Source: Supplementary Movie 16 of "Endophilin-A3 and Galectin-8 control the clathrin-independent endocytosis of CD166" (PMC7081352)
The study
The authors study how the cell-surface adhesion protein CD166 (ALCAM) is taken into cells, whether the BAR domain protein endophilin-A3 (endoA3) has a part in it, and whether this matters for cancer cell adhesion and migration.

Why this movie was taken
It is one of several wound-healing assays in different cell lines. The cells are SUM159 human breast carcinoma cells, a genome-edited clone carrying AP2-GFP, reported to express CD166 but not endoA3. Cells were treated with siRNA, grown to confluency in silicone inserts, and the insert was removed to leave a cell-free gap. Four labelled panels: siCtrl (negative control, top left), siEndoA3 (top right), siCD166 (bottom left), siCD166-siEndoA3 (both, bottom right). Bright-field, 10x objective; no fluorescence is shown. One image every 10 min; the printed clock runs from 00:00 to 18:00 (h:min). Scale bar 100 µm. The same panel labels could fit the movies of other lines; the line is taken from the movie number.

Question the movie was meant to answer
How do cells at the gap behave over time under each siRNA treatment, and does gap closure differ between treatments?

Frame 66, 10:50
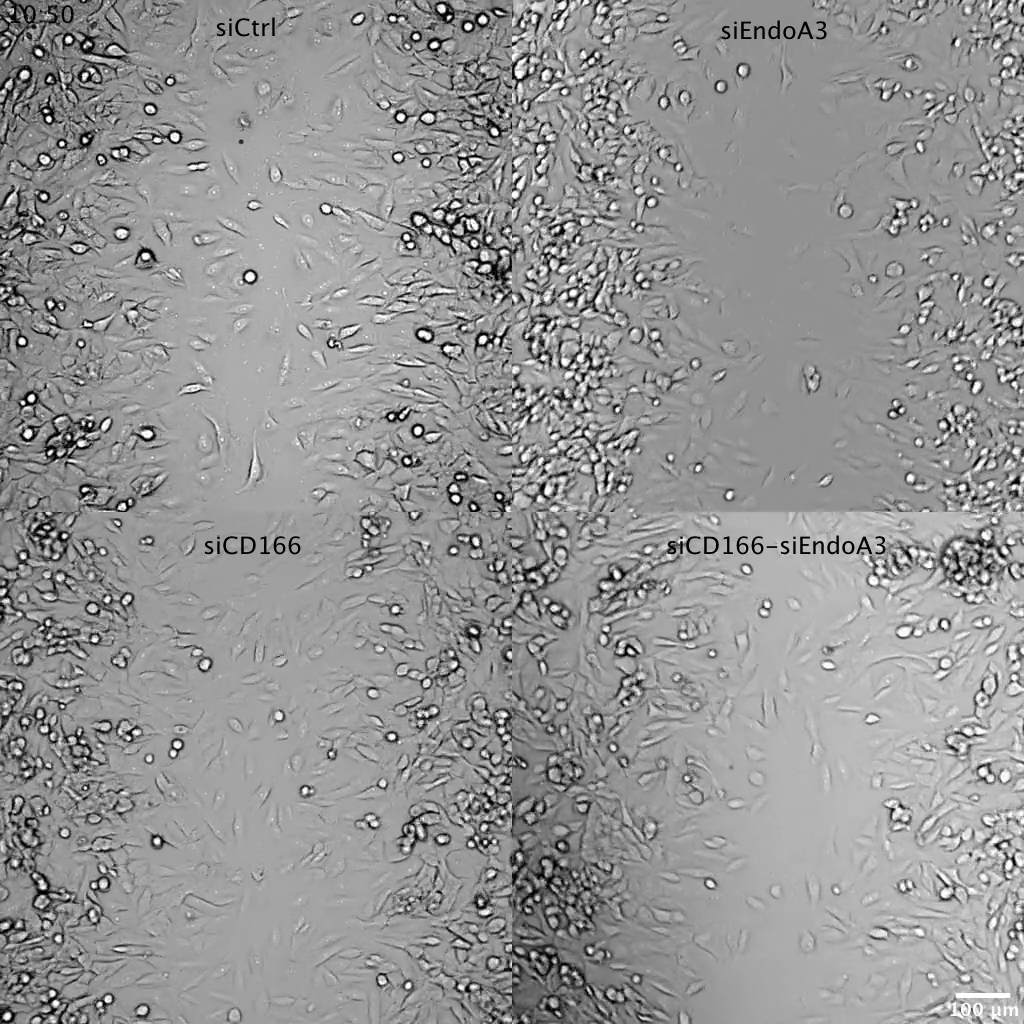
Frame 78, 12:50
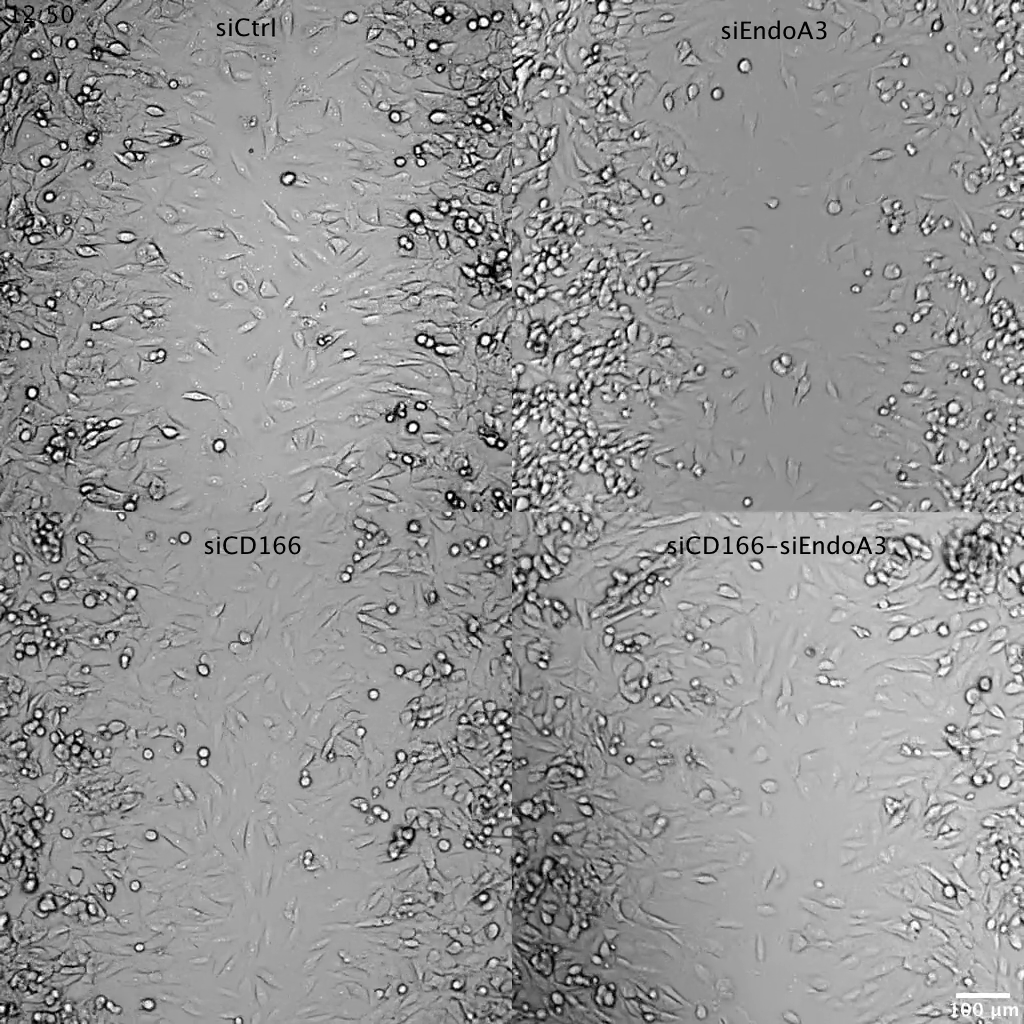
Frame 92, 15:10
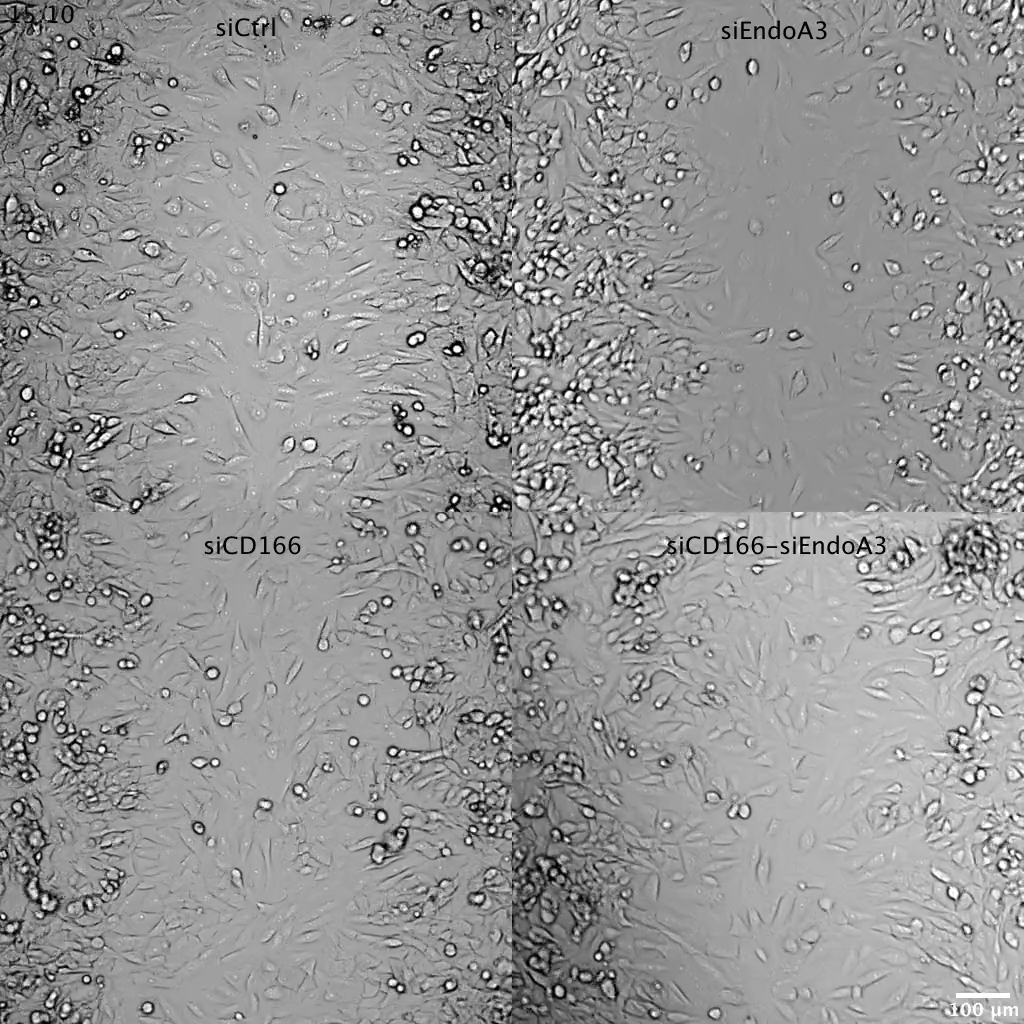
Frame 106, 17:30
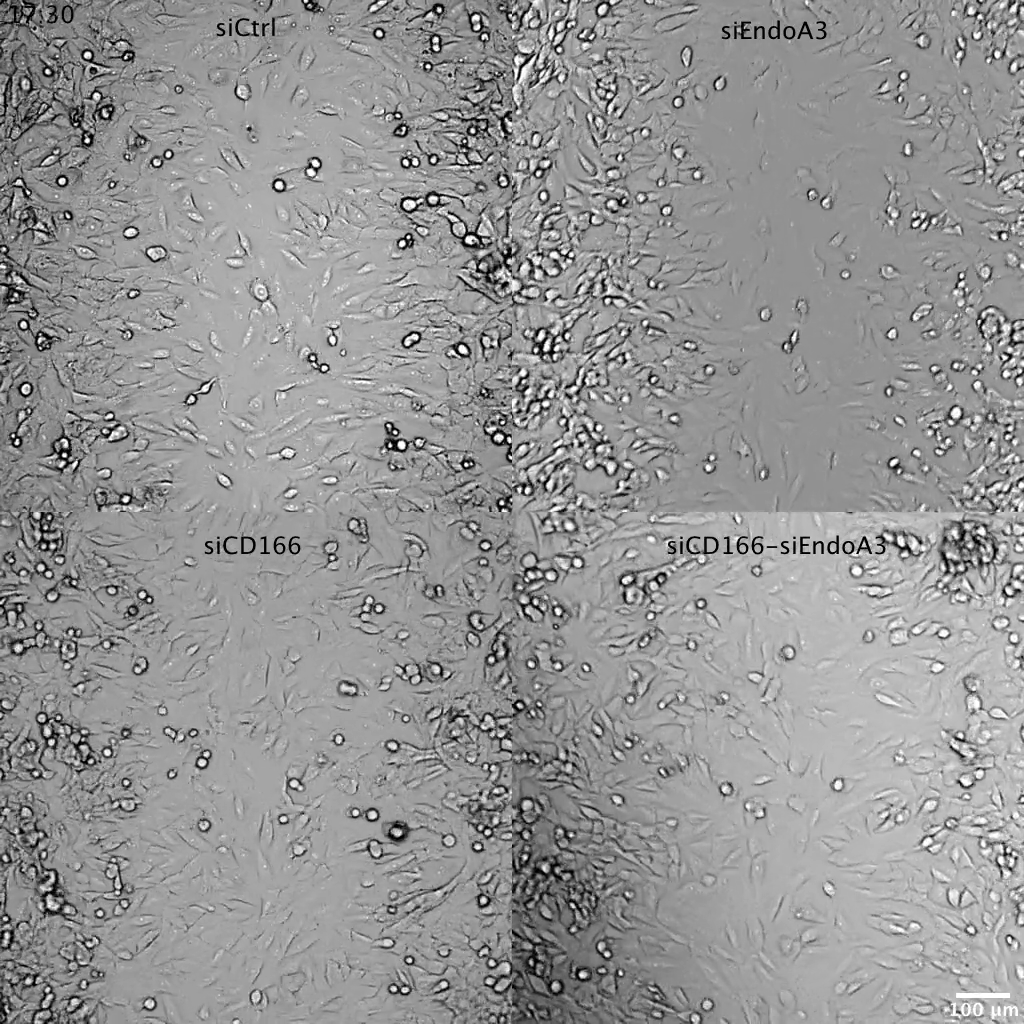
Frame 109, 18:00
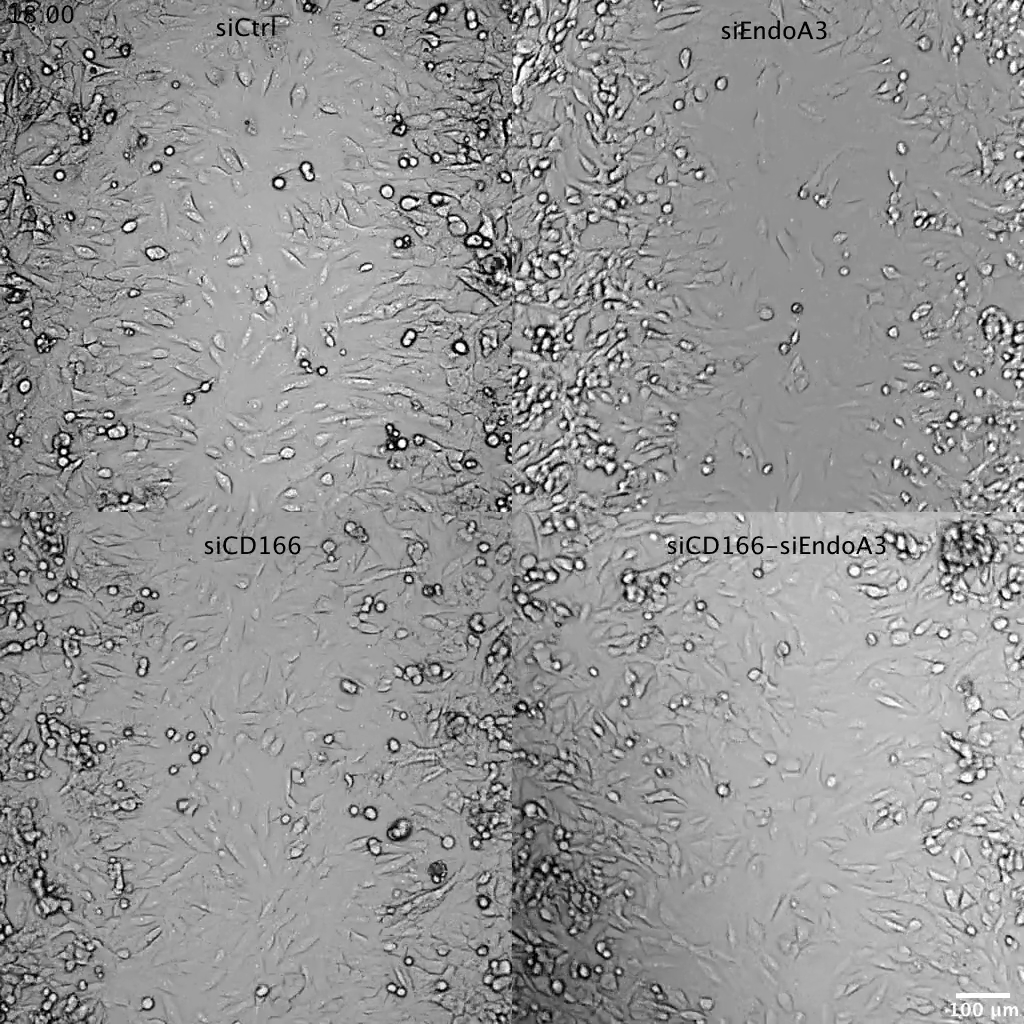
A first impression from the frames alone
Stretched cells form a lasting multicellular bundle carrying a row of rounded cells. Seen: from about 09:40 to 11:00, neighbouring cells at the upper left front elongate side by side into an oblique, arch-like bundle. It keeps its place and direction to 18:00, and rounded cells come to sit in a row along it. Elsewhere the cells exchange neighbours and point in many directions, so an hours-long bundle is unusual for this loosely coupled line, and the notes do not describe it. Inference: the bundle may be under tension, either between the left layer and cells crossing the upper gap or along remodelled matrix, and would require cell-cell or cell-matrix coupling that survives CD166 siRNA. An alternative is simple nematic alignment of crowded spindle cells.

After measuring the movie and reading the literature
A cell clump stretches, detaches and contracts
At one gap edge, a clump of cells that was there from the start is drawn out into a cord for about four hours, after which its rear end withdraws and it gathers into a compact knot; this full sequence was seen once.

What cannot be settled comes first. Whether the cells of this bundle pull on each other needs laser cutting, force or junction data, or tracking through a pile of overlapping cells. None is available, and the full sequence was seen once, in one field.

The first reader saw cells stretch into an oblique bundle at the upper left front of the double-siRNA panel and stay there to the end. The bundle is real, but it does not last, and the rounded cells did not gather on it later. At frame 1 the site is already a heap of rounded cells at the layer's edge. As cells move into the gap, the heap thins and drifts gapward. From about frame 66 to 88 what remains is a cord about 185 µm long. Order at its lower end rises to 0.44, with a steady oblique angle; the upper part was aligned some hours earlier. Then the rear end withdraws, from 29 µm on the cord's axis at frame 85 to 69 µm at frame 91 and 95 µm at frame 109, and order there falls to 0.05. The cells gather into a knot with a thin tail. The cord lasts about four hours, not eight.

By order it is not unusual: the control panel has more persistently aligned places (0.72 against 0.42), and the hourly stability of its pattern is ordinary. Of six clumps or groups examined, one shows the full sequence, one is drawn out and separates, one forms a late bundle in siCD166, and three make no cord. Three other wound movies, seen as sampled frames, gave no clear counterpart, though their layers mostly lack such clumps.

The likeliest account is that migrating cells draw out a pre-existing clump until its rear end loses its grip. Aligned cells walking off one after another is the main rival, and the slow retreat does not exclude it. A fixed scratch is unlikely, since the cord leaves the place. No treatment effect can be claimed.

The paper plots only gap closure for this line and does not mention cords. Its authors say other surface proteins may hold cells together without CD166, so coupling after knockdown would be no surprise. Smooth muscle sheets that contract, tear off and round up are the nearest known relative. What is left as new is only the setting. Uneven starting clumps are probably its cause, which is inference.

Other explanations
1. Nematic alignment of crowded spindle cells heading into the gap, with rear cells walking off and no lasting coupling (about 22%). For: ordinary order and persistence, early alignment of the upper part, slow retreat. Against: the cord shortens and re-compacts after its rear end frees.
2. Cord tethered across the upper gap between the two layers (about 7%). Elongated cells lie above the label, but the cord's upper end is under the label and no continuous connection to the right aggregate was traced; that aggregate's fragment parts from its own parent mass. Cannot be excluded.
3. Scratch, residue or matrix ridge guiding the cells (about 5%). Against a fixed feature: the rear end leaves the place and mostly smooth ground is seen behind it. Matrix carried with the cells is not excluded.
4. siRNA-specific effect (about 1%). One field per treatment, different starting clumps, and a similar bundle in siCD166: not testable.

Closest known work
Nearest opened: PMC10008632 (passages): dense multilayered smooth muscle sheets contract, tear off the substrate and round up into 3D clusters; blebbistatin delays or blocks it. Same: a dense oblong cell mass comes free and rounds. Different: muscle cells, hole formation in a sheet, days, larger scale; here breast cancer cells at a free edge, from an existing clump. 
PMC11078555 (opened, passages): mesenchymal breast cancer spheroids let single cells and strands escape, with elongated, traction-generating cells. Different: 3D collagen, other lines, no detachment and compaction of a cord. 
PMC10019763 (abstract only): myoblast sheets as contractile active nematics, relevant to rival 1. 
PMC4902125 (abstract only): cadherins in mesenchymal streams, a candidate for CD166-independent coupling. 
Left as new: only the setting, one clump of SUM159 AP2-GFP cells at a gap edge.

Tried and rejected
Splice, drift and brightness artefacts: none large enough. Cord as an outlier in orientation order: rejected, stronger order in siCtrl. Cord as an unusually stable pattern: rejected. Lasting to 18:00: rejected. Siblings examined without finding a cord: siCtrl right-margin clump, siCD166 clump near (410, 800), which compacts, Movie 15 siCD166 clump, which disperses. Tracking through the pile was not attempted because cells overlap and the label covers the upper end.

